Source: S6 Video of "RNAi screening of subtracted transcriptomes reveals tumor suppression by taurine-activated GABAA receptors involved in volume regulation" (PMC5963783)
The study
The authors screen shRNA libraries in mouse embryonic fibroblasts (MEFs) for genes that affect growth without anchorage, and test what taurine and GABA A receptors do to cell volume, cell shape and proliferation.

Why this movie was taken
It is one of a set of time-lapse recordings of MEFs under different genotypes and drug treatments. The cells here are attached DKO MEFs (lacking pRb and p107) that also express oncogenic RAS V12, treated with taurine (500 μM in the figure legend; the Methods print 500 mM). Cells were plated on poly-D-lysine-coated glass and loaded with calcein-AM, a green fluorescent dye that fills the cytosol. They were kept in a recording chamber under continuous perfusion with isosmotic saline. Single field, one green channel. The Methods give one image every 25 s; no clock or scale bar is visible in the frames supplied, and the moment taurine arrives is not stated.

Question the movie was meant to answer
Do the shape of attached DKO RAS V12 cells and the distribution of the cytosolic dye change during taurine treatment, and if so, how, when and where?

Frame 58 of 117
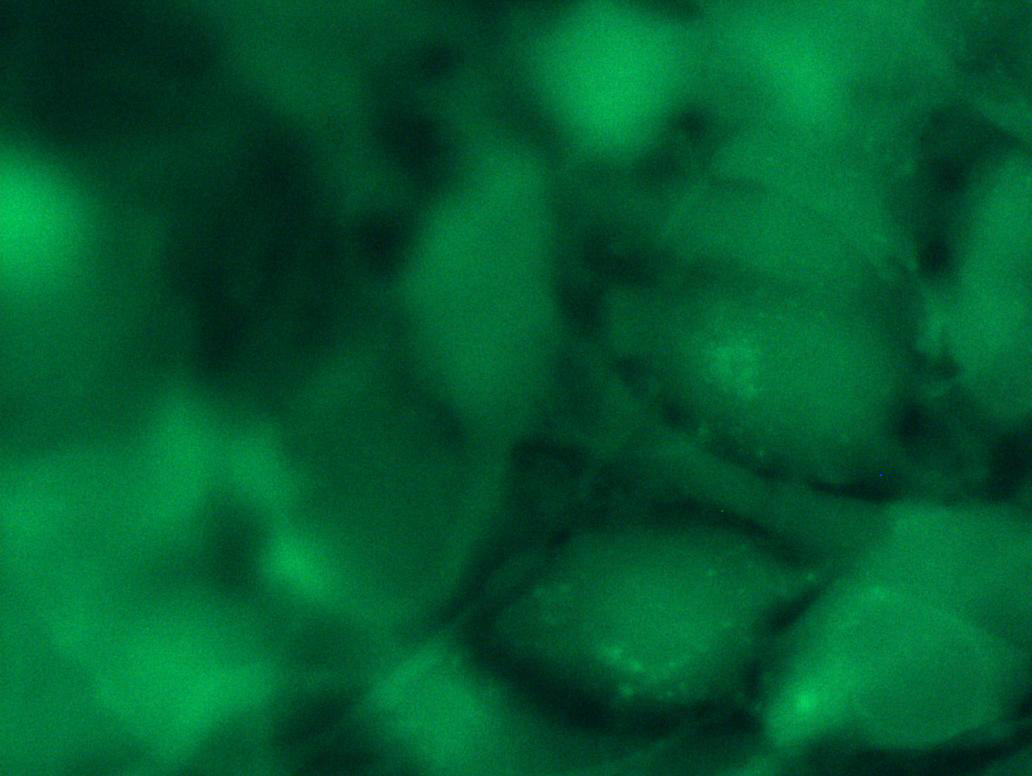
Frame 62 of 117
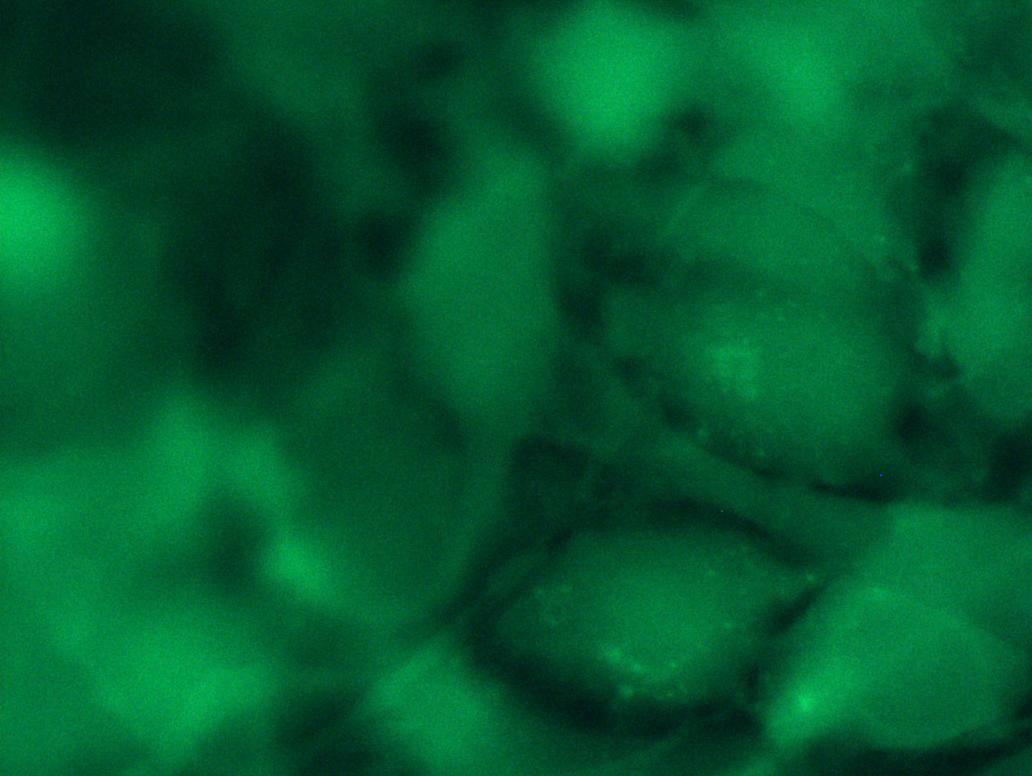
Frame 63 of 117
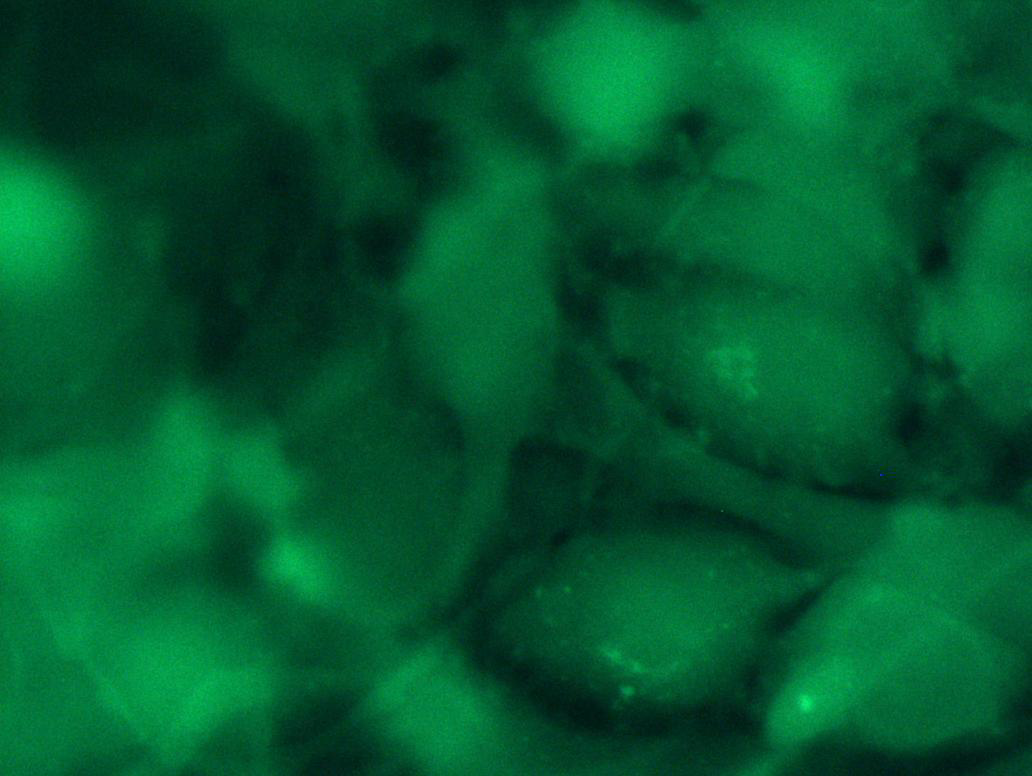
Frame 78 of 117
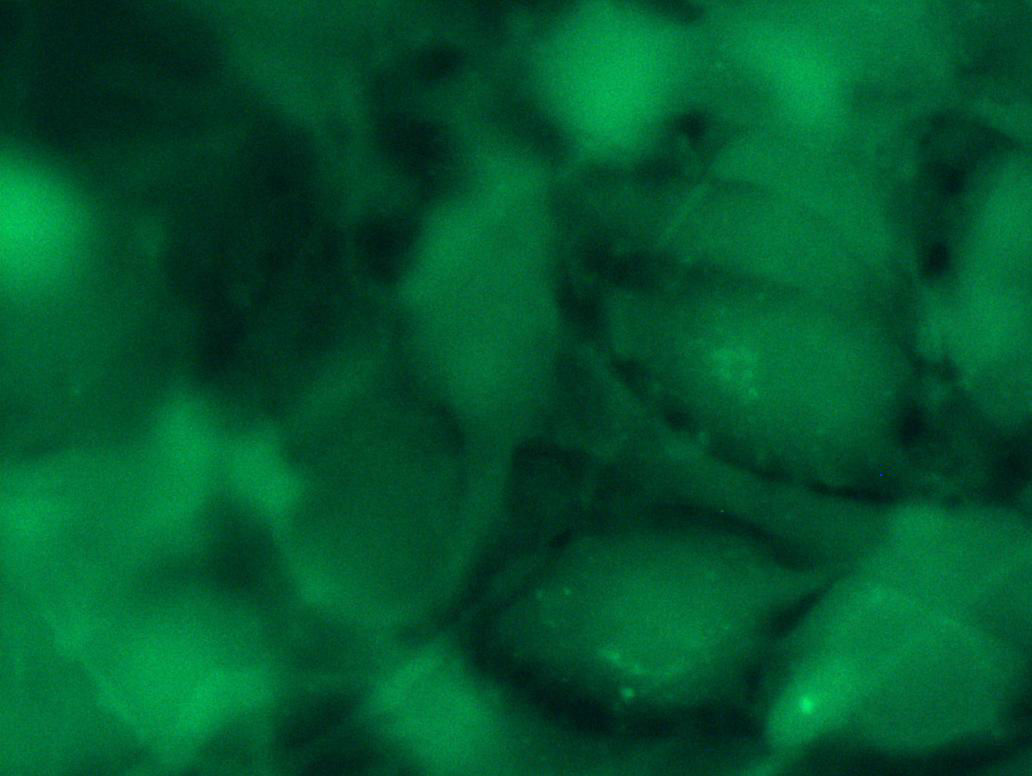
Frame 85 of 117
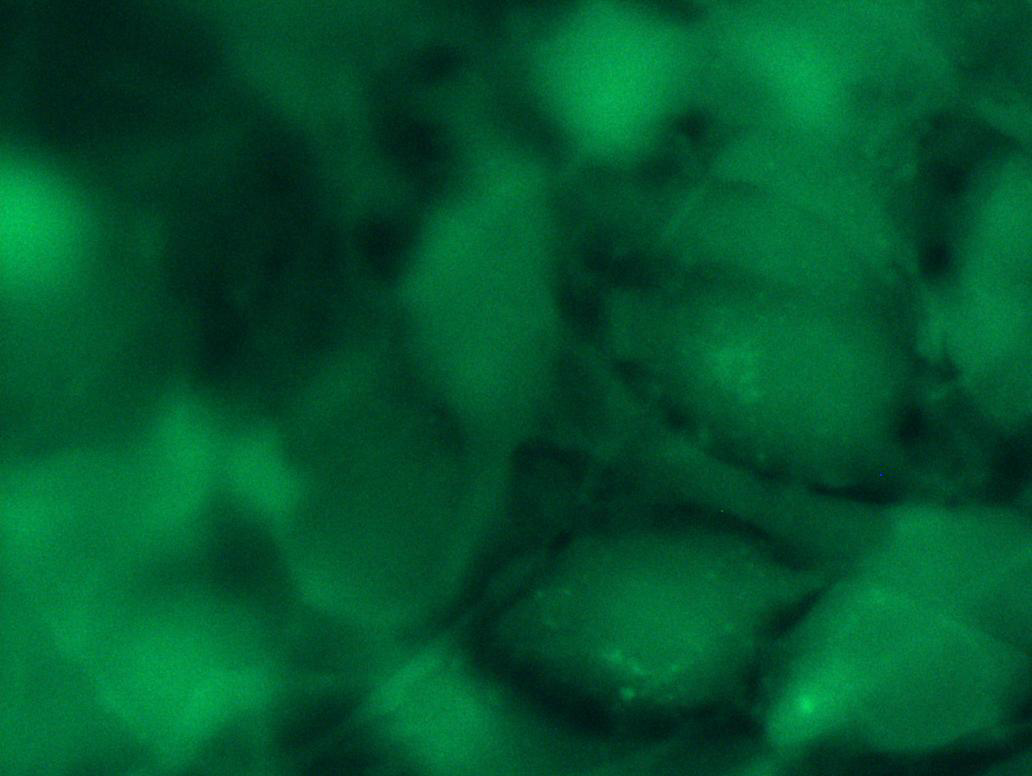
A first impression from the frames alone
One long-lived cytosolic lobe loses its calcein over about 6 min almost in place, with no matching gain nearby. Seen: the lobe is one of the brighter structures from frame 1 through frame 63. It is weaker in frames 67 and 70, almost gone by 73-78, absent by 80-85, and does not return. Neighbouring cells keep their outlines, and the pale cell's margin is then seen as a smooth, closed curve. My notes record loss from the outer side first, at most about a 1% transient gain in the pale sheet, and onset about 50 s after the focus step at frame 63. Known: cleaved calcein is held by an intact membrane, so fast local loss needs leak, cytosol flow or loss of thickness. Inference: the lobe may be a nearly sealed compartment (a bleb, a blebbed fragment or a process of an overlying cell) that became permeable, or a process that retracted out of view. It is the only clear abrupt dye redistribution in the field, and the parent cell survives it. The closeness to the frame 63 step leaves mechanical or perfusion disturbance open as a trigger.

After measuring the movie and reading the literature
A bright cell lobe leaks, then vanishes
In one field of Ras-transformed mouse fibroblasts, a bright rounded lobe that had held its dye since the first frame (1 event) lost about 84% of it over roughly 5 minutes without shrinking, and the faint remainder disappeared between two frames while the neighbouring cells kept their dye.

First the limits: this is one event in one field, and the decisive tests (an impermeant dye in the bath, a membrane label, depth) cannot be run on this movie. The loss is measured; leak, sealing and rupture are inferred.

A bright, rounded lobe at the edge of a pale, flat cell holds its dye for about 27 minutes and then loses it. Total fluorescence falls, not just sharpness. Refocusing at frame 63 raised the lobe's peak but changed its sum by under 5%. From frame 66 the sum falls 84% in 13 frames. The fall slows with time, but an exponential with an offset fits better than a simple one, so the time constant is 2.5-4 minutes depending on model and first-order leak is not proven. The footprint widens meanwhile and shifts 9 pixels toward the pale cell. Blurring the earlier lobe to the late width would keep essentially all the signal and a peak four times higher than seen, which rules out defocus as the main cause.

The faint remainder goes between frames 78 and 79, as a filled disc and about 18 times later step noise. Burst or detachment both fit.

The dye does not visibly reappear. A crescent inside the pale cell gains 2.5% briefly. The pale cell ends unchanged within 0.6%, where full return would give 20%. Wider areas end 0.4-0.6% up, within noise but in the direction that retraction predicts; a return of up to about a fifth, or full spread over a third of the field, cannot be excluded.

In S1, S2 and S3 four tracked blebs lose dye at constant or growing radius, one leaving a dim intact outline. They show that blebs can empty without shrinking. They do not show that one can empty alone: all nine cell bodies measured there dimmed too, one S1 bleb barely leaked, and no tracked bleb vanished in a single step. S4 and S5 show no such lobe.

The best reading is a bleb-like compartment that became leaky and then burst or came away. Its trigger is untested: the focus step three frames earlier may be chance, and taurine's arrival is unknown.

The source paper captions S6 as lack of response; its protrusion section and Figs 4 and 5 cover formation and percentages only. A review already describes large blebs as separate compartments protecting surviving cells, noting that most retract and some are released; lysis of bleb-derived apoptotic bodies is also described. What remains new is the time course of one lobe.

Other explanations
(a) Retraction or emptying into the pale cell or its sheet, about 12%. For: 9 px inward shift, inner flank last, brief +2.5% crescent on the pale side, and a weak final surplus (+0.63% r100, +0.41% r140, about 1.2-1.5 SD). Against: width grows; full return would need +20% over 15k px, +9.5% over 31k, +4.8% over 62k; only if spread over about 246k px (+1.2%, a third of the field) would it hide; retraction does not predict a whole-disc step at 78->79. Partial return of up to roughly a fifth is not excluded. (b) Lobe rising out of focus, then washed away, about 8%. For: widening, a small spread at frame 66 with r<130 total unchanged, floating matter crossing at frame 106. Against: blurring the pre-event lobe to the width seen late keeps about 254k within r<130 and a peak near 53, whereas 41-51k and 12-14 were measured; even a 60 px blur keeps 222k. Detachment stays open for the LAST step. (c) A process or fragment of an overlying dying cell, about 8%: not excluded; no other structure dims with it. (d) Imaging artefact, about 2%: local, no global step at 66 or 79.

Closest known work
Nearest opened: PMC6420883 (a check passages, a check the blebbing section): review saying large blebs compartmentalise cytoplasm, may protect the cell from loss of cytosol, mostly retract, and are sometimes released. Same: bleb as a separate compartment beside a surviving cell. Differs: toxin-damaged cells; the section read gives no dye-loss time course of one bleb. Note that 'most retract' favours rival (a). PMC12401683 (opened by passages): apoptotic bodies lyse and release content under NINJ1 control; same loss of vesicle integrity; differs in apoptotic macrophages and hours. PMC5963783 (opened): same kind of protrusion, formation only. Seen in search lists, not opened: PMC10657445, PMC5680215, PMC8293990. Hepatocyte bleb rupture is a memory lead; a search did not find it. Left as new: only the measured two-stage time course of 1 lobe with its neighbour undrained.

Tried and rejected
Retraction by dye budget, placebo discs and detection-limit arithmetic; defocus by focus steps at 43 and 63 and by simulated blur; bleaching by far-field normalisation. My first report called the loss first-order: withdrawn after a check. Event at frame 107 (x772,y200): a one-frame out-of-focus blur at 106. S4 frame 15: a small bright spot lost at a focus or exposure change. Tracks not used: S2 upper-right bleb after frame 109 and S1 bleb after about 32 (fits drift or inflate onto neighbouring signal).

